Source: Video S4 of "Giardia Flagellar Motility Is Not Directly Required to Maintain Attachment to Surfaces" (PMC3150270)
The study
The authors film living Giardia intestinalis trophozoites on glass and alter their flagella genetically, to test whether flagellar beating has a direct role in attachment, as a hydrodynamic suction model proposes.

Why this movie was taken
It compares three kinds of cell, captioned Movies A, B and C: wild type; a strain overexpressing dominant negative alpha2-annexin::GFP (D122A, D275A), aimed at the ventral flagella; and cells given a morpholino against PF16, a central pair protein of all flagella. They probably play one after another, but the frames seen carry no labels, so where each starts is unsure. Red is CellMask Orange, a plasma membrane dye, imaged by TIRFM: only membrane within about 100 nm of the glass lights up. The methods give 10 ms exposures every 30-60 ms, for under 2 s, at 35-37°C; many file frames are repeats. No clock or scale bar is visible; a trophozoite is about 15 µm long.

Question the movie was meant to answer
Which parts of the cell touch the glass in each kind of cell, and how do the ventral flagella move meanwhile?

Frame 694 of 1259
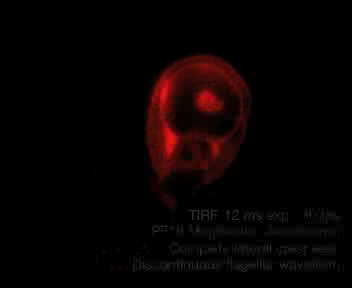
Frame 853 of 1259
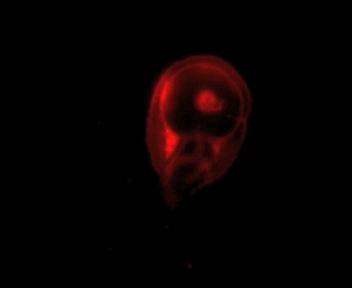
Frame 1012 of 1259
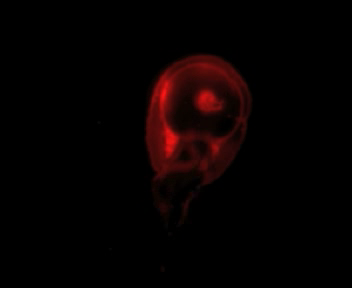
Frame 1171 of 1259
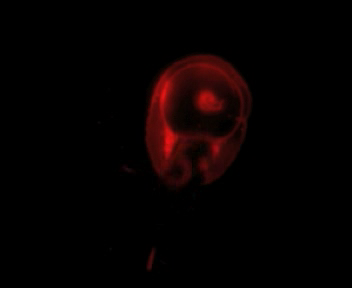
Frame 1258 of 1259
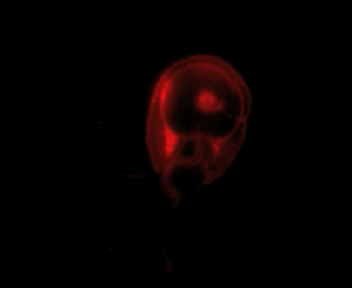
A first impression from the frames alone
Sharp strands suggest the knockdown's pauses are real rather than strobe artefacts. Seen: the strand keeps nearly one arc at about 808-870 and nearly one hook at about 1204-1234, and looks sharply drawn at 970, 1042, 1114 and 1222. The caption gives 12 ms exposures at 30 per second. Inference: to look frozen at that rate, a regular beat would need to run near 30 Hz or a multiple, so one exposure would span about a third of a cycle or more and should smear. A defined curve therefore favours an axoneme that has nearly stopped. In wild type, two alternating postures fit sampling near half the beat rate, which blurs far less. This would make residual beating intermittent, with near-arrest while the seal persists. The weak point is timing, since the captioned rate and the under-2-s duration in the methods disagree.

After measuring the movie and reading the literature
Knockdown flagellum stalls; strand sharpness barely tests it
In one Giardia cell depleted of the flagellar protein PF16, the visible ventral flagellum holds or nearly holds one bend twice while the cell stays attached, as the paper already reports for this strain, but the strand is about as sharp when it moves as when it stalls, so sharpness does not by itself prove that it stopped.

The deciding test could not be run: the real acquisition interval is unknown, and only every third file frame was available. The test that the first reader proposed, sharpness, came out non-specific.

Giardia's ventral flagella leave the rear of the adhesive disc and lie in a groove behind it (Fig 1A). In this one cell depleted of PF16, a central-pair protein, the cell stays sealed to the glass while the visible strand moves irregularly. Of the two named holds, one is a hold of the proximal bend, at about frames 815-875 (-0.6 px per kept frame), although the distal end still changes shape. The other, 1204-1234, is a creep of 1.2 px, against about 5 px in quick stretches. They are not duplicated images, since other flagella change meanwhile.

Three of the four frames cited as sharp belong to a travelling bend, not a hold. Strand width is 7.4 and 8.4 px in the holds and 7.1-7.3 px in quick stretches. Artificial blur over 0.38 of a cycle is softer than the real frame in all 30 hold frames, but also in 42 of 43 quick frames. So sharpness does not tell stopped from moving. Strand width still makes a 30 Hz beat with a 12 ms exposure unlikely, by a crude estimate; that part of the reader's logic stands as inference.

A slower alias remains. The bend drifts toward the disc in 137 of 167 steps and reverses slightly in the hold, as a wagon wheel does. A beat near 9-10 Hz seen about every 100 ms would look similar. A search for codec traces of hidden frames was undecided. Also against real pauses, Video S2 showed no sustained hold, though at 117 ms sampling. For real slowing, the knockdown passes in order through many phases, while the one wild-type cell jumps between postures, and the authors recorded slowing by other imaging.

I therefore hold real slow, intermittent beating as most likely, about 70%, for this one cell. That PF16 loss causes it is the authors' result, not tested here. It is already in the paper: mean 4 Hz, 200 ms pauses, pauses every six to eight cycles, and 'transiently paralyzed ventral flagella (Video S4)' with the seal intact. What is left is a caution about sharpness and an unproven drift toward the disc, which I rate at 10% as a real tip-to-base wave. Time-stamped raw frames or imaging at several hundred frames per second would decide both.

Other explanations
(1) Alias at about 30 Hz or a multiple: about 3%. For: sign-changing, reversed drift. Against (inferred): smear expected to be much wider than the strand; over three times the wild-type 9 Hz.
(2) Alias of a beat near 9-10 Hz, sampled about every 100 ms because intermediate acquisitions are missing from the export or from every-third-frame decoding: about 18%. For: wild-type rate, reversed drift, width independent of speed, only about 0.11 cycle of blur. Against: authors' slowing by other imaging; no trace of hidden frames, but that test was undecided.
(3) Repeated or frozen images: under 3%; other flagella change.
(4) Flagellum mechanically held at the glass: about 5%; bend later moves on; contact force untested.
The remaining few percent is other causes, such as change of depth in the TIRF field. Real tip-to-base waves are a question of direction, compatible with the best explanation, and are scored under novel case.

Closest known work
PMC3150270, the source (opened by passage), is nearest: same movie, same claim of intermittent ventral beating with the seal kept. What is left is only a check: sharpness does not discriminate, and the apparent drift is toward the disc. PMC6615630 (opened, PF16 passages): Leishmania PF16 deletion is almost completely paralysed, not intermittent. PMC4204823 (opened, beat-frequency passages): loss of mouse SPAG6, the PF16 homologue, lowers ciliary beat frequency and coordination; no holds seen in passages read. PMC2944832 (abstract only): PF16 in Plasmodium male gametes.

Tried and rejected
First groove window misplaced, replaced. Fig 2D could not be matched to frames to calibrate time. Skipped frames unavailable. S1 kymograph line fell off the groove and later frames were stills. S2 runs at clip starts rejected as stills. Posture-matched blur test does not separate holds from motion, and blockiness does not decide on hidden frames. Searches for high-speed Giardia imaging found no open paper with an independent beat rate; central-pair searches are checks.

